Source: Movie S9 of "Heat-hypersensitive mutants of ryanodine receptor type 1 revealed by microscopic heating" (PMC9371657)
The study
The authors use a focused infrared laser to warm cells locally and briefly, and image calcium in HEK293 cells and mouse skeletal muscle carrying normal RyR1, a calcium release channel, or mutants related to malignant hyperthermia.

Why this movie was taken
It is the mutant muscle example for the stronger heat pulse; a wild-type muscle given the same pulse is in a separate movie. A flexor digitorum brevis muscle fibre isolated from a heterozygous R2509C RyR1 mouse is loaded with the calcium dye Cal-520 (green, brighter when calcium rises). Single-panel fluorescence view. Base temperature 23°C, heat pulse about 9°C. The printed clock runs from -4.956 to 10.033 s over 125 frames (about 0.12 s apart); zero is probably the start of heating, but this and the pulse length are not stated for this movie. Scale bar 50 µm. The small round green spots are not identified.

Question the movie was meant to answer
Does the Cal-520 signal or the appearance of the mutant muscle fibre change around a local heat pulse, and if so, when and where?

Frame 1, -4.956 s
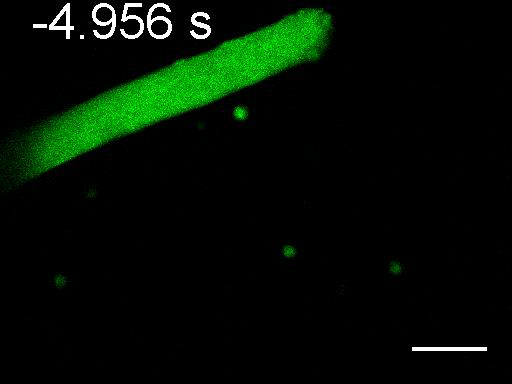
The fibre is a single muscle cell that keeps most of its calcium in the sarcoplasmic reticulum, behind RyR1 channels. Normally an action potential runs down the T-tubules, their voltage sensors (Cav1.1) pull RyR1 open, calcium floods the myofibrils and the sarcomeres shorten; SERCA pumps then return the calcium and the fibre relaxes. Each RyR1 is a tetramer, so this heterozygous fibre probably carries channels mixing normal and R2509C subunits. In other work, malignant hyperthermia mutations make RyR1 leak or open too readily, and R2509C fibres of this muscle rest at higher calcium than wild-type ones [PMC8277899]. The heat pulse tests whether warming alone, without a nerve or electrical command, can open these channels enough to raise cytosolic calcium and perhaps drive contraction.

Five seconds before clock zero the fibre appears to be at rest. Cal-520 fills it fairly evenly, with no local hot spot or wave front, and the cell lies extended and gently curved, about 30 µm wide, with one blunt end in view. The signal fades toward the other end, probably because the fibre leaves the focal plane there rather than because calcium is lower. Since Cal-520 brightness also depends on dye loading, this frame cannot show whether this fibre's resting calcium is raised; only changes from this baseline will be informative.

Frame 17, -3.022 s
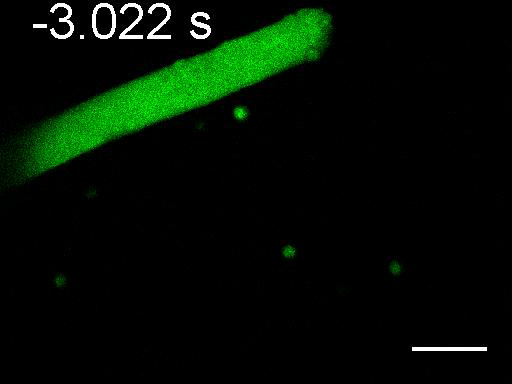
The mutant fibre stays at rest for these two seconds, with no sign of calcium release or contraction. Cal-520 remains even along the cell, varying only by pixel noise, and the blunt end and both edges keep their positions, so the sarcomeres are not visibly shortening. At 23°C, then, whatever calcium the R2509C-containing channels leak is probably balanced by SERCA uptake and by export across the surface membrane, leaving cytosolic calcium steady at a level this dye cannot put a number on.

The frames come about 0.12 s apart, so a wave spreading slowly along the fibre should have been caught, whereas very brief or very small local release events could be lost in the noise. The steady signal also argues against noticeable bleaching or spontaneous activity so far, which makes this a usable baseline for the heat pulse.

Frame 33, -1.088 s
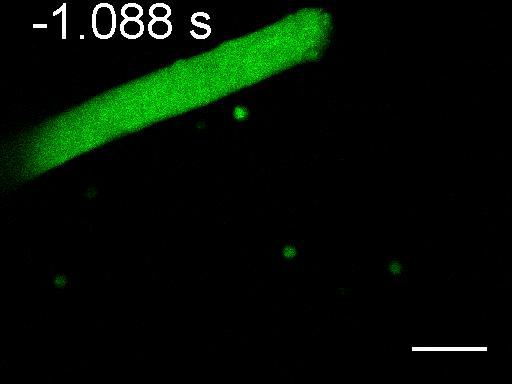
The mutant fibre remains quiescent up to about one second before clock zero: Cal-520 stays even from the blunt end to where the cell fades from view, and the cell's edges and tip hold their positions, so neither calcium release nor shortening is visible. Nearly four seconds of steady signal strengthens the view that, at 23°C, calcium leaking through R2509C-containing channels is matched by its removal, with no slow upward creep that would suggest the fibre is drifting toward spontaneous release.

This steadiness matters for the test to come. If RyR1 opens when the fibre is warmed, the change should stand out against a flat baseline, and a rise starting close to clock zero would be hard to put down to chance spontaneous activity. The sarcoplasmic reticulum is presumably still loaded, but Cal-520 reports cytosolic calcium and cannot show how full the store is.

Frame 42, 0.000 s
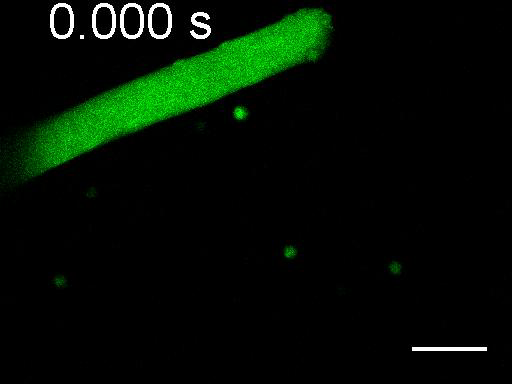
The mutant fibre reaches clock zero still at rest: Cal-520 stays even along the cell, with no brighter patch or advancing front, and the tip and edges hold their positions apart from slight irregularities no larger than the flicker between frames. RyR1 has therefore not yet released enough calcium to register, and the sarcomeres have not visibly shortened.

If heating starts at zero, this frame can cover only the first moment of it, so the lack of response says nothing yet about whether the R2509C-containing channels are heat-sensitive. Water warms quickly under a focused infrared laser, but calcium must then leave the sarcoplasmic reticulum faster than SERCA and the cytosolic buffers can take it up before Cal-520 brightens. Warming itself usually dims calcium dyes somewhat, so a small early release could be partly masked. The next frames are the real test, against nearly five seconds of flat baseline.

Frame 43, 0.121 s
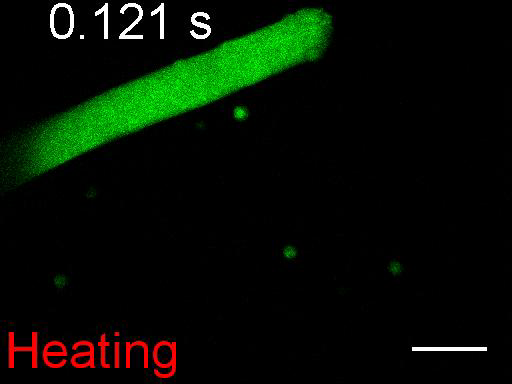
The mutant fibre already begins to raise its cytosolic calcium in this first frame labelled "Heating". Cal-520 brightens by only about 4–5% along the middle and 2–3% toward the two ends, but the gain appears along the whole visible cell and exceeds the flicker of the preceding five seconds. The spot beside the fibre dims by about 5%, as fluorescence usually does on warming, so the calcium rise is probably larger than the dye shows. In the wild-type fibre of the companion movie, Cal-520 dims by about 4–5% along most of the cell at this moment. The clock-zero frame, which carries no label, is therefore probably the last unheated baseline.

In normal excitation, voltage sensors open RyR1 within milliseconds. Heat bypasses that command, and R2509C-containing channels that open a little more as they warm could outpace SERCA and the cytosolic buffers within a tenth of a second. Heat-evoked depolarization is also possible. The tip and edges have not moved, so no shortening is visible at this low level of activation.

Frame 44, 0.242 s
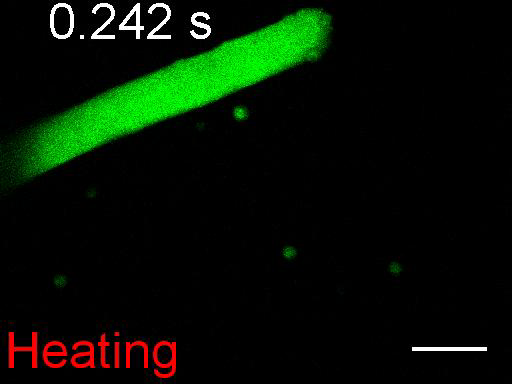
The mutant fibre is now raising its cytosolic calcium steeply: within one frame Cal-520 climbs from a few percent to about 25% above rest. Measured against each place's own resting brightness, the gain is nearly the same along the whole visible fibre, including the dim fading end, and lower only at the blunt end, at about 20%. The middle stands out mainly because it was brighter to begin with. The spot beside the fibre dims by about a tenth, so a real calcium rise is the best reading.

Calcium diffuses only a few micrometres through buffered cytoplasm in 0.12 s, and no front is visible, so many release sites along this length probably opened almost together. Heat opening R2509C-containing RyR1 fits this, provided the warmed zone covers most of the visible fibre. A heat-evoked depolarization acting through Cav1.1 would also act along the whole cell and remains possible. The wild-type fibre of the companion movie dims by about 6–7% at this time, which points to the mutation, although it is a single control cell.

The tip and edges have barely moved, so the sarcomeres have not visibly shortened; calcium may still be binding troponin, or be too low for much force.

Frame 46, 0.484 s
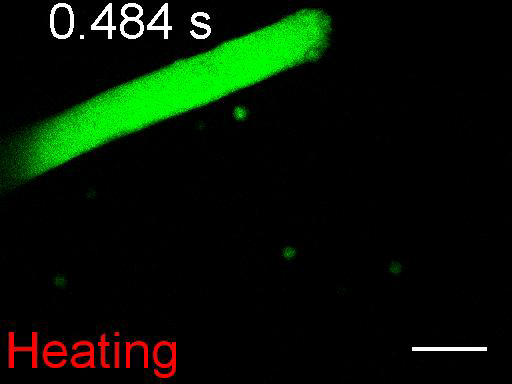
The mutant fibre keeps gaining cytosolic calcium for as long as the heating continues: Cal-520 climbs in each successive frame, to roughly 1.6 times rest at the fading end, where it can still be read, and about 1.3 times at the blunt tip. The spot beside the fibre is about a tenth dimmer, as expected from warming. A single action potential would normally give a release that peaks within milliseconds and is already decaying by now, so this quarter-second climb fits better with RyR1 held partly open by warmth, leaking faster than SERCA and the buffers can take calcium up. Repetitive firing could also build calcium like this, and calcium-induced release may be adding to it.

The bright stretch widens without a distinct travelling front. The initially brighter middle is reaching the display's maximum first, so this widening need not mean that release began there or is strongest there, and the true peak is hidden.

The tip and edges have moved by less than about 1 µm. Cal-520 binds calcium tightly, so it can brighten strongly at levels probably still too low for troponin to switch on clear shortening.

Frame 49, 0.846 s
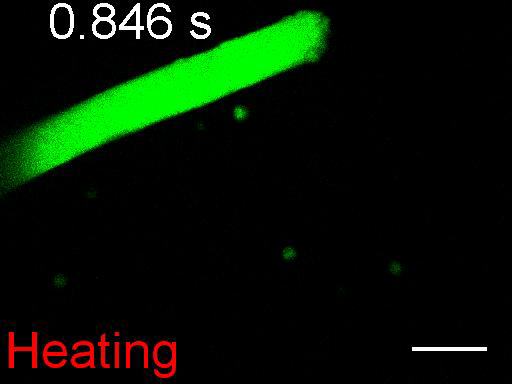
The mutant fibre keeps accumulating cytosolic calcium under continued heating, so release still outpaces removal about 0.7 s after the rise began. Cal-520 gains in small steps from frame to frame. The middle is now near the display's ceiling and the stretch at that ceiling widens toward both ends, but a similar proportional rise everywhere would look the same, because the dimmer flanks reach the limit later. At the fading end the signal has passed twice its resting value, gradually and without a sharp front. That fits warmed RyR1 channels leaking in a graded way, perhaps reinforced by calcium-induced release, better than a regenerative wave. Repetitive firing is not excluded.

The sarcomeres may be starting to shorten: the blunt tip draws back slightly over successive frames, by roughly 1–2 µm, while the spot beside the fibre stays put. Calcium may therefore be reaching the level at which troponin permits weak cross-bridge force, which warming could favour by speeding myosin. The shift is small enough that a slight tilt or focus change of the tip could also explain it.

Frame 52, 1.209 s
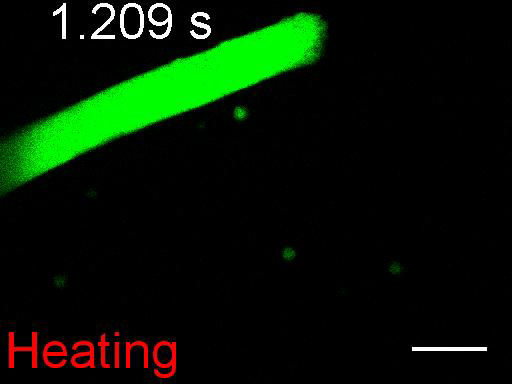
The mutant fibre is still gaining cytosolic calcium more than a second after heating began, and its blunt end is now clearly moving. The tip draws back roughly another 2–3 µm in small steps while the spot beside the fibre stays put. This continued movement in one direction makes a passing focus change less likely, and fits calcium on troponin permitting weak, slow cross-bridge force. Surface irregularities further along hold within about 1 µm, so the movement belongs mainly to the end of the cell rather than to pulling from beyond the field. Calcium need not be its only cause: in the companion movie the end of a wild-type fibre also draws back or tilts out of focus under the same pulse, without a Cal-520 rise.

The Cal-520 gain is now clearest toward the fading end, where it continues without a sharp front, because the rest has reached the display's ceiling. Sustained RyR1 leak still fits. The part that was most out of focus shows the largest proportional gain, so movement into the focal plane may exaggerate the calcium rise there. A plateau in the middle cannot be excluded.

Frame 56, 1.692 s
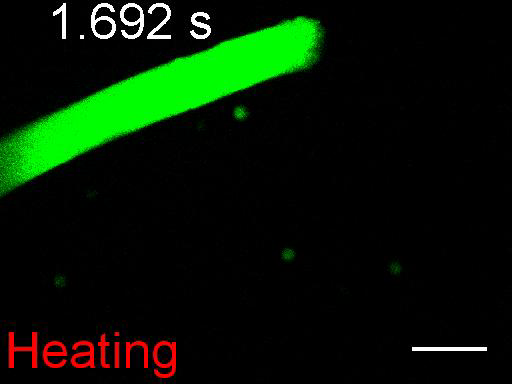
The mutant fibre's blunt end is now visibly drawing in and bending while heating and calcium release continue. The tip moves roughly 3 µm, partly back along the fibre and partly sideways toward its concave side, while the spot beside the fibre and the surface irregularities further along hold nearly still. Contraction of the end stretch is the simplest reading. Bending probably means that sarcomeres on the concave side shorten more, or that attachment to the dish restrains part of the cell.

Cytosolic calcium is still rising toward the fading end, where Cal-520 gains gradually without a sharp front. RyR1 leak thus probably still exceeds SERCA uptake about 1.5 s into heating, although a shift into focus may add to the gain there.

The slow, steady movement, unlike a twitch, fits partial troponin activation, but calcium may not be the whole cause. In the companion movie the wild-type fibre's in-focus end recedes by about 13 µm over the same time while Cal-520 only dims; haze left behind shows that much of this is a tilt out of focus. Warmth acting directly on the filaments could contribute: heating alone can shorten fast skeletal myofibrils in relaxing solution, though significant shortening there needed about 40 °C, warmer than the roughly 32 °C expected here [PMC10591409].

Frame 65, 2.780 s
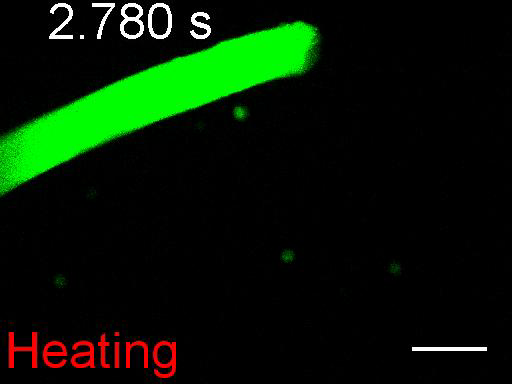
The mutant fibre keeps its end drawn in for as long as it is heated, with no sign of relaxing. The blunt tip draws back and swings toward the concave side by roughly another 4 µm over 1.1 s, while the spot beside the fibre barely moves. The middle bows outward very slightly, so bending still accompanies the movement. The speed is now about half that of the preceding half second. Cross-bridges may be nearing a balance with attachment to the dish and the cell's own stiffness. A full tetanus in a fast fibre would normally shorten it much sooner, so partial activation still fits best.

Cytosolic calcium has not begun to fall where it can be judged: Cal-520 still climbs at the extreme fading end. About 2.5 s into the response, RyR1 leak therefore probably still matches or exceeds SERCA uptake, and the sarcoplasmic reticulum is not obviously exhausted. Fibre sliding or moving into focus at that end could contribute, and the saturated middle remains unreadable.

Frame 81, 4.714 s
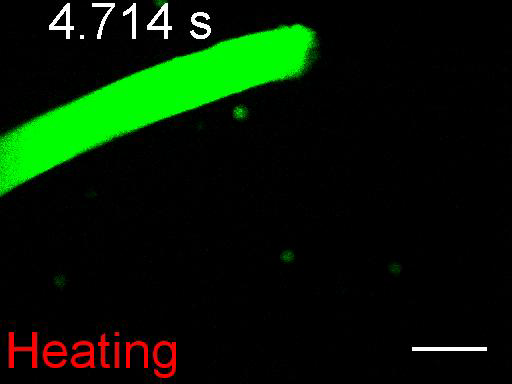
The mutant fibre holds its contraction and is settling toward a steady length under continued heating. The blunt tip still draws back and swings toward the concave side, but only by roughly 2–3 µm over 1.9 s, well under half the preceding rate, and the fibre shows no relaxation. Cross-bridge force is therefore probably coming into balance with the cell's stiffness and its attachment to the dish. A fall in activation could also slow the movement, but the fibre would then be expected to start re-extending.

Cytosolic calcium remains raised where it can be judged: Cal-520 at the extreme fading end still gains a little over a tenth, ever more slowly, as it too nears the display's ceiling. Release and SERCA uptake thus appear nearly matched there, about 4.5 s into the response, although the end's slow movement may supply part of the last gain. The sarcoplasmic reticulum has evidently not emptied enough to end the response, perhaps because pumped calcium is recycled through warmed RyR1. Whether this balance depends on heat awaits the laser being switched off.

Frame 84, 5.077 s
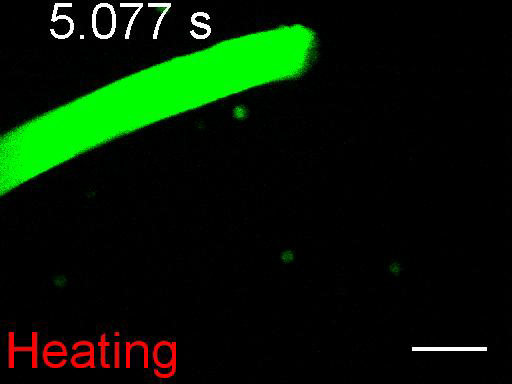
The mutant fibre does not visibly change over this third of a second: it stays contracted, with cytosolic calcium still raised, while the label shows heating continuing at about 5 s. The blunt tip and surface irregularities hold their positions, and Cal-520 at the fading end, the clearest place to judge it, varies no more than the flicker between frames. That is compatible with the slow shortening seen before, since at the last rate the tip would have moved only about half a micrometre, so it cannot show that movement has fully stopped.

RyR1 leak and SERCA uptake therefore still appear nearly matched on that flank, with cross-bridge force probably balanced by the cell's stiffness and attachments. Calcium in the middle could be drifting unseen because the display is saturated there.

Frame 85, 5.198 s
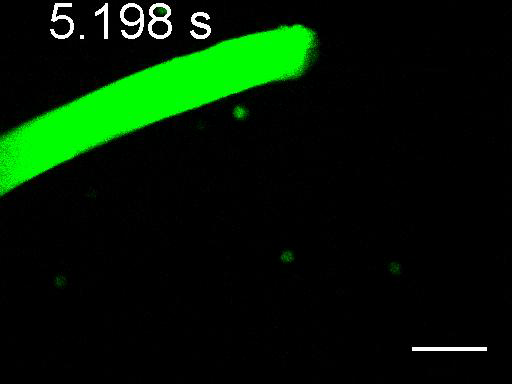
The mutant fibre has just lost its heat stimulus, since the "Heating" label is gone in this frame after about 5 s, but it has not yet visibly relaxed. The blunt tip and edges hold their contracted positions. Cal-520 remains high along the cell, and at the fading end it looks perhaps slightly grainier and dimmer, a difference too small to separate from flicker.

At most about 0.12 s of cooling is covered. A small heated volume usually cools quickly, so if warmth was holding R2509C-containing RyR1 open, the leak should now drop. SERCA must still clear the accumulated calcium, and cooling slows those pumps. Troponin and the cross-bridges would then switch off later still.

Cooling should also brighten the dye, which could hide an early calcium fall, and the saturated middle would hide one anyway. Persistence here therefore does not yet mean that release sustains itself without heat.

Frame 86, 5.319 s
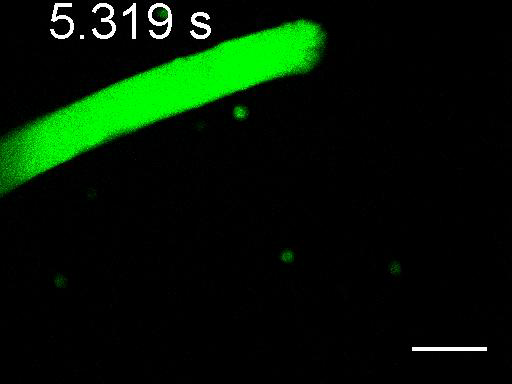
The mutant fibre is now relaxing within about a quarter second of losing its heat, so the contraction depended on continued warming. Cytosolic calcium is falling: Cal-520 drops clearly at the fading end and along the edges, and graininess begins to show elsewhere, while the spot beside the fibre brightens slightly as it cools. Surface irregularities along the middle barely shift, so sliding does not explain the loss, although movement out of focus may deepen it at the fading end. Release through RyR1 has therefore probably dropped sharply, letting SERCA and the buffers win even though cooling slows the pumps. The sarcoplasmic reticulum can evidently still take calcium back.

The blunt tip springs outward by roughly 6 µm in one frame, a little under half of the drawing-back built up over five seconds, while the sideways bend has only begun to ease. Elastic recoil probably drives this as cross-bridges let go. Most of the middle remains saturated, so calcium there may still be high; cooling may thus be cutting force directly, as well as through troponin losing calcium. The wild-type fibre of the companion movie allows for this: its end also starts to return in this frame and is back within about three quarters of a second, with no calcium rise to clear.

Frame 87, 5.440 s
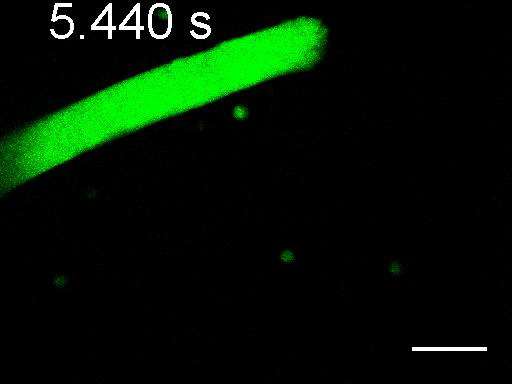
The mutant fibre continues to clear calcium and relax, and the two are now running at different paces. Cal-520 falls further at the fading end, and the stretch at the display's ceiling shrinks toward the middle, with the blunt end also turning grainier; the nearby spots stay level. This inward retreat need not be a wave: if SERCA and the buffers lower calcium everywhere, the flanks, which started lower, would drop below the ceiling first. A slower fall in the middle, where release was probably greatest, is also possible.

The blunt tip swings back by only about 2 µm, against 6–7 µm in the previous frame, so most of the elastic recoil is already spent while Cal-520 is still high. Force thus appears to fall ahead of the dye signal, which supports cooling weakening the cross-bridges directly. Alternatively, Cal-520, being a high-affinity dye, may stay bright at calcium levels too low to keep troponin strongly activated.

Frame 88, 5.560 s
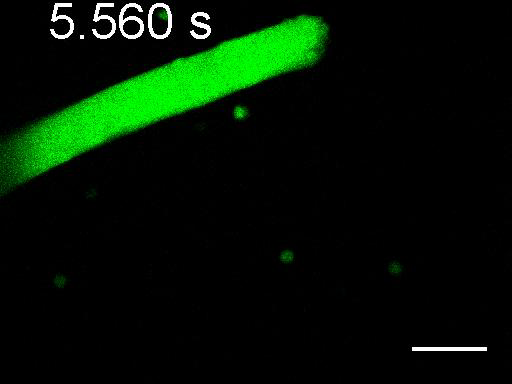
The mutant fibre keeps pumping calcium out of its cytosol, with no sign that release has become self-sustaining about 0.4 s after the "Heating" label disappeared. Cal-520 falls further at the fading end, and grainy, below-ceiling signal now reaches deeper into the middle stretch, leaving a smaller saturated core, while the nearby spots stay level. Calcium is therefore probably falling in part of the strongly activated region too, not just on the flanks.

This clearance looks slow beside the decay after a single twitch. Five seconds of raised calcium has probably filled parvalbumin, the soluble buffer that normally speeds the fall in fast fibres, leaving the cooled SERCA pumps to do most of the work. Residual leak through R2509C-containing channels, or slow release of calcium from Cal-520, could also prolong it.

The blunt tip swings outward by only about 1–2 µm more, so mechanical relaxation keeps slowing as the remaining recoil is spent.

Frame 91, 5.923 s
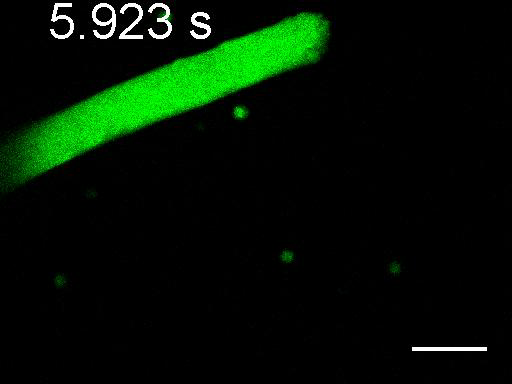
The mutant fibre is now clearing calcium along its whole visible length, including the middle stretch that had been unreadable. Over 0.36 s the saturated core breaks up into grainy, below-ceiling Cal-520 signal, with only patches near the maximum left, while the fading end dims further and the nearby spots stay roughly level. The most strongly activated region therefore has no obvious self-sustaining release about 0.7 s after the heating label disappeared. The loss is graded, with no moving front, so it fits SERCA and the buffers lowering calcium everywhere from different starting levels. How fast the middle fell before it left the ceiling remains unknown.

The blunt tip swings outward, away from the concave side, by only about 1–2 µm over these three frames, far slower than the first recoil. Cal-520 is still well above its resting level, so calcium recovery continues to lag mechanical relaxation. The last slow movement probably reflects residual cross-bridges letting go and viscoelastic creep against the dish.

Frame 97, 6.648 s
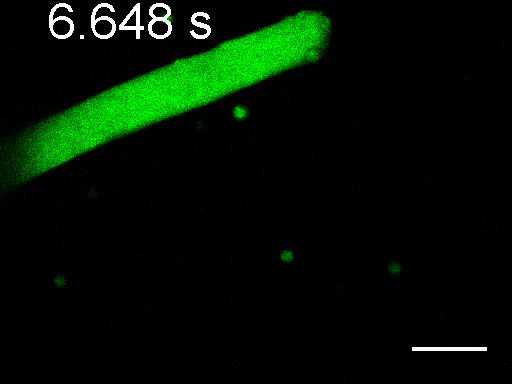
The mutant fibre keeps returning calcium to its stores, but only gradually, and 1.5 s after the heating label disappeared it is still well short of rest. Cal-520 dims along the whole cell by small, graded steps, leaving the middle the brightest stretch but now mostly below the display's ceiling, while the nearby spots stay roughly level. Calcium there is thus falling without rebound or a new wave, so the R2509C-containing channels have not visibly restarted release at 23°C.

The fading end, readable throughout, seems to lose signal more slowly than just after heating stopped. SERCA should slow as its calcium supply drops, and calcium coming off parvalbumin or a small residual RyR1 leak could hold the level up; these cannot be separated here.

The blunt tip extends and straightens by only about 1–2 µm over 0.7 s, with no renewed shortening. Mechanical relaxation has thus slowed to a creep while Cal-520 stays raised, in keeping with calcium already being too low for much force.

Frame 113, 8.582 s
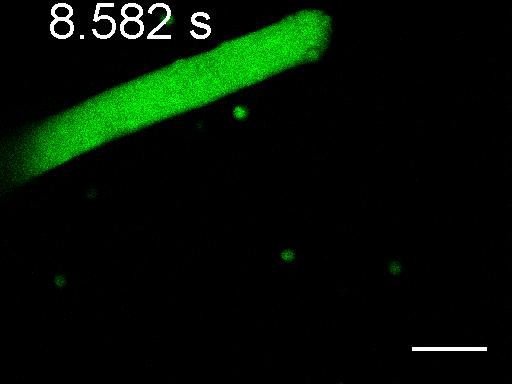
The mutant fibre is in the slow tail of its recovery: 3.4 s after the heating label disappeared, it is still lowering cytosolic calcium. Cal-520 dims slightly along the whole cell over 1.9 s, far less per second than just after heating stopped, and the middle remains the brightest stretch. The nearby spots stay roughly level and the pre-heat baseline was flat, so bleaching is unlikely to explain the loss.

A tail lasting seconds fits SERCA working at low calcium while parvalbumin gradually gives up its load. A small persistent leak through R2509C-containing RyR1 could also slow recovery. No rebound or wave appears, so the raised calcium has not rekindled release at 23°C.

The blunt tip creeps outward by less than 1 µm, so mechanical relaxation is nearly finished. Cooling should be long over, so the lack of force now probably means that the remaining calcium, though visible to a high-affinity dye, is too low to activate troponin appreciably.

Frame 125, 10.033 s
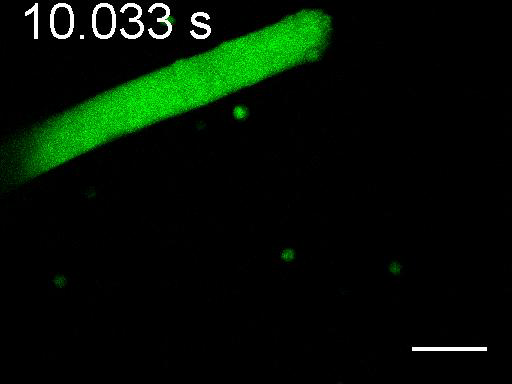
The mutant fibre is almost steady as the recording ends, 4.8 s after the heating label disappeared, with any further calcium clearance now very slow. Cal-520 dims by only a percent or two over 1.5 s and still stands about 10% above its pre-heat level along the visible cell. The blunt tip and surface irregularities hold their positions, so the fibre neither shortens nor visibly extends further. No wave or renewed release appears, although heating has recently challenged the R2509C-containing channels for 5 s.

SERCA uptake is probably only just outpacing calcium coming off parvalbumin and any residual RyR1 leak. The recording ends too soon to show whether the fibre regains its original baseline or settles slightly above it.

Overall, calcium began to rise within the first heated frame, a slow contraction followed, and both largely reversed once heating stopped. That fits heat-opened RyR1. The wild-type fibre of the companion movie, given the same pulse, shows no calcium rise, which points to the mutation, although one fibre of each kind is little to go on. Its end moved as well, so the movement here may not be due to calcium alone. Excluding heat-evoked depolarization needs channel block.

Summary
A resting muscle fibre keeps calcium in its sarcoplasmic reticulum: RyR1 releases it, SERCA returns it, and calcium on troponin permits shortening. This mutant fibre was quiet from -4.956 to 0.000 s, with flat Cal-520 and no movement. In the first heated frame, 0.121 s, Cal-520 rose by about 4–5% along the middle. By 0.242 s it was about 25% above rest along nearly the whole visible length, less at the blunt end, with no travelling front. It climbed until the display saturated, unlike a single action potential response, which fits RyR1 held partly open by warmth. Movement of the blunt end was suggested from about 0.85 s and clear by 1.209 s. The tip drew back about 13 µm and swung sideways about 6 µm, slowing by 4.714 s. The heating label disappeared at 5.198 s. By 5.319 s calcium was falling and the tip had sprung outward; relaxation slowed afterwards. Calcium declined in a long tail, probably through SERCA uptake opposed by buffers giving up calcium and perhaps residual leak. By 10.033 s the fibre had nearly regained its starting shape, with no renewed release.

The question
Yes: this fibre's Cal-520 signal and shape both change during heating, and the movie answers this clearly. The signal is flat through 0.000 s, starts up at 0.121 s, rises steeply at 0.242 s along most of the visible fibre, and stays high until heating ends. Movement, clearest at the blunt end, is evident by 1.209 s. Both begin reversing at 5.319 s; by 10.033 s shape is nearly restored, while Cal-520 remains about 10% above rest. Display saturation hides the peak size and time course in the middle. In the companion movie a wild-type fibre given the same pulse only dims, by about 10% in its middle, so the calcium rise points to the mutation, although that is one fibre of each kind. The wild-type end also moves. The movie does not prove RyR1 is the route or exclude depolarization through Cav1.1.

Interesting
1. Movement and calcium can part company. The mutant tip recoils about 6 µm at 5.319 s while Cal-520 is still near the display ceiling. The wild-type fibre's in-focus end recedes by about 16 µm during heating and returns within about a second without any calcium rise, partly by tilting out of focus. Warmth may directly favour thin-filament activation or cross-bridge force; relaxed fast myofibrils can be made to shorten by heat, though significantly only near 40 °C [PMC10591409]. Moderate confidence in the movement, low in its cause. Test with through-focus imaging, a low-affinity dye, a myosin inhibitor, and heated skinned fibres at fixed calcium.

2. Calcium rises for seconds yet falls when heating stops, with no visible wave. Release may be graded by temperature rather than self-sustaining: in the companion movie, a mutant fibre given a 3.5 °C pulse gains only about 30%, more slowly, and also reverses. Fairly confident of the pattern, less of the mechanism. Map temperature alongside calcium, vary pulse size within one fibre, and compare RyR1 block with tetrodotoxin and Cav1.1 block.

3. Recovery is slow and incomplete by the end. Cal-520 is still about 10% above rest at 10.033 s, and about 6% in the mutant fibre given the smaller pulse, whereas both wild-type fibres end within about 2% of rest. Parvalbumin unloading, slowed SERCA or persistent RyR1 leak could explain it. Low confidence about the cause. Record longer with a ratiometric dye, add an RyR1 inhibitor after heating, and measure store calcium.

